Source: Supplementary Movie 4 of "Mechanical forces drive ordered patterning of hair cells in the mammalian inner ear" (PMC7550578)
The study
The authors image the developing mouse hearing organ, the organ of Corti, in fixed tissue and in live cochlear explants, and build mechanical models to ask how hair cells and supporting cells come to be arranged as they are.

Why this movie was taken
It is part of the basic description of how individual cells behave in untreated explants. The explant is from an embryonic day 15.5 ZO1-EGFP transgenic mouse. ZO1-EGFP (green) labels tight junctions and so outlines cells at the apical surface; there is no separate marker of cell type. A red dot, added by the authors, marks one cell to follow. Single panel, confocal with Airyscan detector, maximum projection of a z-stack. The printed clock (h:m) runs from -01:15 to 02:00 over 14 frames, so about 15 min apart; what time zero marks is not stated. Scale bar probably 5 µm, as in the matching figure; the movie itself does not give its length.

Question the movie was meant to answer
What happens over time to the marked cell's apical outline and to its contacts with its neighbours?

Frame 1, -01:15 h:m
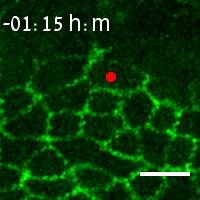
The sheet is the prosensory epithelium of the embryonic cochlea, where hair cells and supporting cells are sorting into the organ of Corti. Each cell reaches the surface with a small apical face, and neighbours are sealed together by tight junctions. ZO1-EGFP sits on the cytoplasmic side of those junctions, next to the adherens junctions and their actomyosin, so the outlines show where tension and adhesion meet. At E15.5 hair cells are differentiating from base to apex; in other epithelia, cells at such stages rearrange by shrinking and growing junctions, and can divide or leave the surface. Following one cell tests whether it keeps its apical area and its neighbours.

The marked cell now holds a broad apical face, about 6 µm wide if the bar is 5 µm, clearly larger than the small cells it borders. ZO1 is clear along its border with two smaller cells below it and at its lateral corners, but faint and broken on the far side, so part of its perimeter is uncertain. That side may lie outside the bright plane or carry less ZO1. The surrounding cells vary in size and shape, with no regular mosaic yet evident in this small field. Without a fate marker, the cell cannot be called hair or supporting cell.

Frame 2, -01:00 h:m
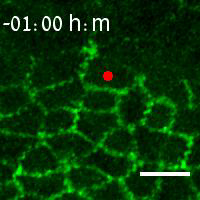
The marked cell keeps its broad apical face and its recognisable neighbours over these 15 minutes. Its outline moves together with the surrounding junctions, so the shift is mostly drift of the explant rather than migration of this cell. The cell's width barely changes, and it still sits over the same two smaller cells. ZO1 is now more continuous along its border with one of them, but sparse along its border with the other, and its far side remains unresolved. That unevenness could reflect local junction remodelling or a junction lying outside the imaged depth; it does not show that a contact has been lost.

Elsewhere, the junction between two neighbouring cells dims while both cells and the bright vertex at its end persist. In other epithelia, ZO1 and actomyosin are continually redistributed along stable contacts, which probably contributes here, though tilt or focus could also dim one edge. No neighbour exchange, division or cell loss is evident.

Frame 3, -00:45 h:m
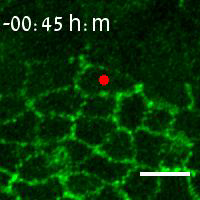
The marked cell still holds its broad apical face and its contacts with the same two small neighbours, while the ZO1 along those contacts is unevenly distributed. The border with one neighbour, continuous 15 minutes ago, is now broken into patches; the border with the other, sparse before, is now a continuous line ending at a bright vertex. This reversal argues against steady loss of either contact. ZO1 exchange and changing junctional tension could contribute, but so could tilt or focus. The far side now shows as a thin, incomplete arc, so the apical outline looks like a flattened dome, roughly twice as wide as tall. Because that edge was unresolved earlier, the arc does not show that the cell shrank.

Deeper in the sheet, the junction between two other neighbours fades to a few spots while their surrounding borders persist. That could be junction remodelling or a lapse in detection; fusion or neighbour exchange cannot be inferred from it yet.

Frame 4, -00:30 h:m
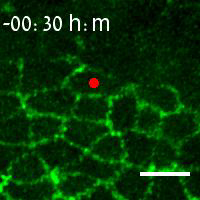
The marked cell keeps its broad, flattened apical face and both small neighbours, so its contacts are being maintained rather than exchanged. Those two neighbours still share a junction that meets the marked cell at the same bright vertex. ZO1 shifts again along their borders with it: one regains a short continuous stretch, while the other stays sharp near the vertex but blurs toward the lateral corner. The far-side arc strengthens on one flank and remains open elsewhere, so any change in area is within the uncertainty. The widest visible span is still about 6–7 µm, if the bar is 5 µm.

Deeper in the sheet, the junction that had faded to spots is again a nearly continuous line between the same two cells. This argues against fusion or lasting contact loss. Either ZO1 was temporarily depleted there or detection lapsed; a change in depth or tilt is plausible, since another cell's outer border has also become visible.

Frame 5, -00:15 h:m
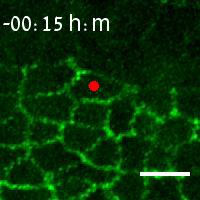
The marked cell keeps its apical face and both small neighbours, and its perimeter can now be followed almost completely. A thin line of ZO1 runs along the far side from a bright three-way vertex to the lateral corner, so the outline looks like a shallow lens, about 6 µm wide and 3 µm deep if the bar is 5 µm. The cell may be slightly narrower than before, but the earlier gaps make that uncertain. The far-flank vertex also joins it to a lateral neighbour whose borders have become clearer, so this is probably a contact newly resolved rather than newly made.

ZO1 is now nearly continuous along the border with the two small cells, while their shared junction fades just below it. Deeper in the sheet, two junctions break into spots as an adjoining border strengthens. The cells persist, so this fits the repeated fluctuation in ZO1 or focus, with no clear neighbour exchange.

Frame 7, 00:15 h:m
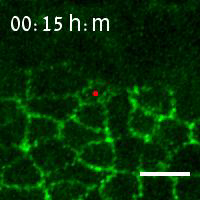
The marked cell has abruptly reduced its apical face, after holding it for over an hour. At 00:00 it is still broad, about 5–6 µm wide, so most of the loss falls within the next 15 minutes. Its outline is now a ragged ring of ZO1, about 3 µm wide and 2 µm deep if the bar is 5 µm. The small neighbour directly beneath keeps its size, which argues against general shrinkage of the tissue.

The cell is probably constricting its apex through junctional actomyosin, as in other epithelia where cells ingress or delaminate; squeezing by neighbours could also contribute. Its lateral corners have drawn inward, and the second small neighbour appears to extend alongside it, though that neighbour's upper border is unresolved. The cell still touches the neighbour beneath, but its other contacts are uncertain. Dimming of adjacent borders suggests some focus change, so the exact area is approximate. A ring remains, so the cell has not visibly left the surface.

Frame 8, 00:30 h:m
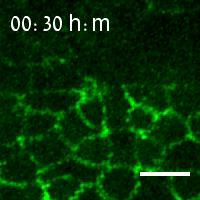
The marked cell's apex has probably kept closing, with its ring of ZO1 drawn into a tight, bright cluster. The authors' dot is absent here, so I identify the cell by position, just above the same small neighbour. The small loop left there is about 1.5 µm wide and 2 µm tall if the bar is 5 µm, about half its previous width. The most intense ZO1 sits where the loop meets that neighbour, as expected when junctional material is packed into a shrinking perimeter. Focus could contribute, but junctions elsewhere have not brightened overall while this cluster has.

The neighbour beneath keeps nearly the same area, about 7 µm², but has become narrower (about 3.3 to 2.7 µm) and taller. Its long axis, which lay along its border with the marked cell, now points toward the closing apex. That fits inward pulling as the shared border shortens, though squeezing from the sides could do the same, and its taper toward the lower vertex is not explained by pulling from above. The lower vertex persists, so the cell is deforming while staying attached. Constriction before delamination is now more likely, but the remaining ZO1 means exit is not shown, and a cell body below the surface would be invisible.

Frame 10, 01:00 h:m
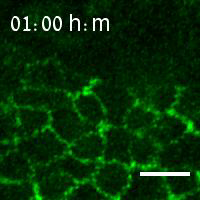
The marked cell has probably closed its apex almost completely: the small loop of ZO1 has collapsed to a compact bright bar with no opening I can resolve. By 00:45 little of the loop remained, and now the bar is about 2 µm long and under 1 µm wide if the scale bar is 5 µm. I still identify the cell by position, without the dot. The bar could be its fully contracted ring, or junctional ZO1 where neighbours are beginning to meet over it. It runs outward from the neighbour beneath, with the lateral neighbour on one side and the area beside the second small neighbour on the other, which is where those two would meet. Delamination is likely but its completion is not shown.

The neighbour beneath has settled into a smooth oblique oval, about 3.9 by 2.4 µm, reached mostly by 00:45. Its area, about 7 µm², has hardly changed, so it is reshaping around the closure rather than spreading into the vacated surface, and its broad former border with the marked cell has shrunk to little more than the point where the bar begins. In the E18 mouse cochlea the surface likewise stays sealed as a dying outer hair cell constricts its apex, and developing supporting cells there do not enlarge theirs (PMC5602105).

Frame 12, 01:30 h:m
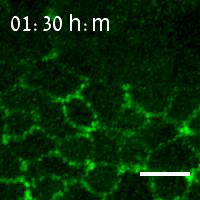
The marked cell has probably lost its apical face: the compact bar of ZO1 has thinned and dimmed into what looks like a single junction. By 01:15 the bar was already fainter. It is now a beaded line about 2 µm long, if the bar is 5 µm, meeting the oval neighbour at a vertex. At its outer end it joins the lateral neighbour's thin upper border, and a faint line leads the other way over the second small neighbour. So the line probably separates those two cells, which have gained a contact where the marked cell stood. That fits surrounding cells sealing over a delaminating cell while surplus junctional ZO1 disperses. Focus could dim it too, but the neighbour's adjoining border stays sharp. A ring collapsed below resolution, or a body beneath the surface, cannot be excluded, and ZO1 does not show which way the cell went or whether it died.

The oval neighbour now has an almost continuous outline, still about 3.9 by 2.5 µm, so it is holding its shape and area rather than visibly expanding into the vacated surface. Its lower vertex has resolved into two short parallel strands of ZO1, either opposite borders of a narrow wedge of another cell or junctions overlapping in the projection.

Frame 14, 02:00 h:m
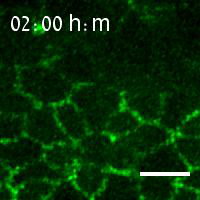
The surface has stayed sealed where the marked cell closed, so the loss of its apex looks lasting, not a brief constriction. At its presumed position, a short ZO1 junction still meets the small neighbour, and no loop reopens at 01:45 or 02:00. The branch leading from its outer end now continues as a thin line over the second small neighbour to that cell's far corner. This probably is the second neighbour's upper border. Allowing for drift, it lies close to where the marked cell's far border ran, and it encloses roughly 17 µm², against about 11 µm² for this cell before the collapse. So the second neighbour has probably taken over much of the vacated surface and now meets the lateral neighbour. The line is faint, so the area is approximate, and the missing dot and unseen cell body leave the marked cell's exit and fate unproven.

The neighbour beneath keeps the same oblique tilt. It was about 4 by 2.3 µm at 01:45 and now measures about 4.4 by 2.4 µm, but its lower border is open, so the lengthening is uncertain. The paired strands there no longer resolve, which does not show neighbour exchange. Beside the second neighbour, another small cell's lower border brightens, probably an existing contact gaining ZO1 or coming into focus.

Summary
The cochlear prosensory epithelium is a sheet of cells sealed at their apices by tight junctions, coupled to adherens junctions and actomyosin. In other epithelia, such a sheet can lose a cell without leaking: its apical ring contracts while neighbours seal over it. The E18 mouse cochlea also stays sealed when outer hair cells die (PMC5602105). The marked cell probably left the surface in this way. From -01:15 to 00:00 it held a broad apical face, about 5–7 µm wide if the bar is 5 µm, above the same two small neighbours, while ZO1 fluctuated along its contacts. By 00:15 the apex was a ragged ring about 3 µm wide, less than half its area 15 minutes before; by 00:30 it was a small loop with a bright ZO1 cluster. At 01:00 only a compact bar remained, which thinned to a junction-like line by 01:30. No opening returned by 02:00. The neighbour beneath turned from an oblong lying along the marked cell into an oblique oval by 00:45, with little change in area. Other cells kept recognisable apices nearby, so the collapse was local, although drift and focus changed throughout.

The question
The marked cell's apical outline stayed broad, then shrank rapidly until no open apex could be resolved, and its contacts contracted with it. The movie answers the outline part fairly clearly: compare -00:45, 00:15 and 01:00. It answers the contact part less firmly. The cell kept both small neighbours until 00:00. At 00:15 it still touched the one beneath, but its link to the second was uncertain. By 01:30–02:00 a short junction stood in its place, probably a new contact between its lateral neighbour and the second small neighbour, with the one beneath reaching that junction only at a vertex. Delamination is the best reading, but the dot is missing from 00:30, the far border was often faint, and the cell body is never seen.

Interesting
First, the vacated surface was probably shared unequally. The second neighbour's faint upper border ends up near the marked cell's former far border, and its area rises from about 11 to roughly 17 µm², while the neighbour beneath stays near 7–8 µm². Confidence is low to moderate, because that border is faint; mosaic membrane labelling with deeper z-stacks could test it.

Second, the neighbour beneath swung its long axis toward the closing apex and then stayed an oblique oval. It may have been pulled as the shared border shortened, or squeezed from the sides. Confidence in the shape change is moderate, in its cause low. Imaging myosin II and cutting the ring or a flanking junction by laser would separate pulling from squeezing. Contraction of the ring is itself not the only possible trigger: in the fly notum, apical constriction of extruding cells starts with microtubule loss rather than a change in actomyosin (PMC9233712).

Third, ZO1 concentrated as the apex closed, peaking at 01:00, then dimmed more than junctions elsewhere. Junctional material may be compacted and afterwards dispersed or internalised. Confidence is moderate for the sequence, but focus could contribute to the brightness. Total ZO1 summed over full z-stacks, with a membrane reference and photobleaching, would test this; a caspase reporter would show whether the cell was dying.

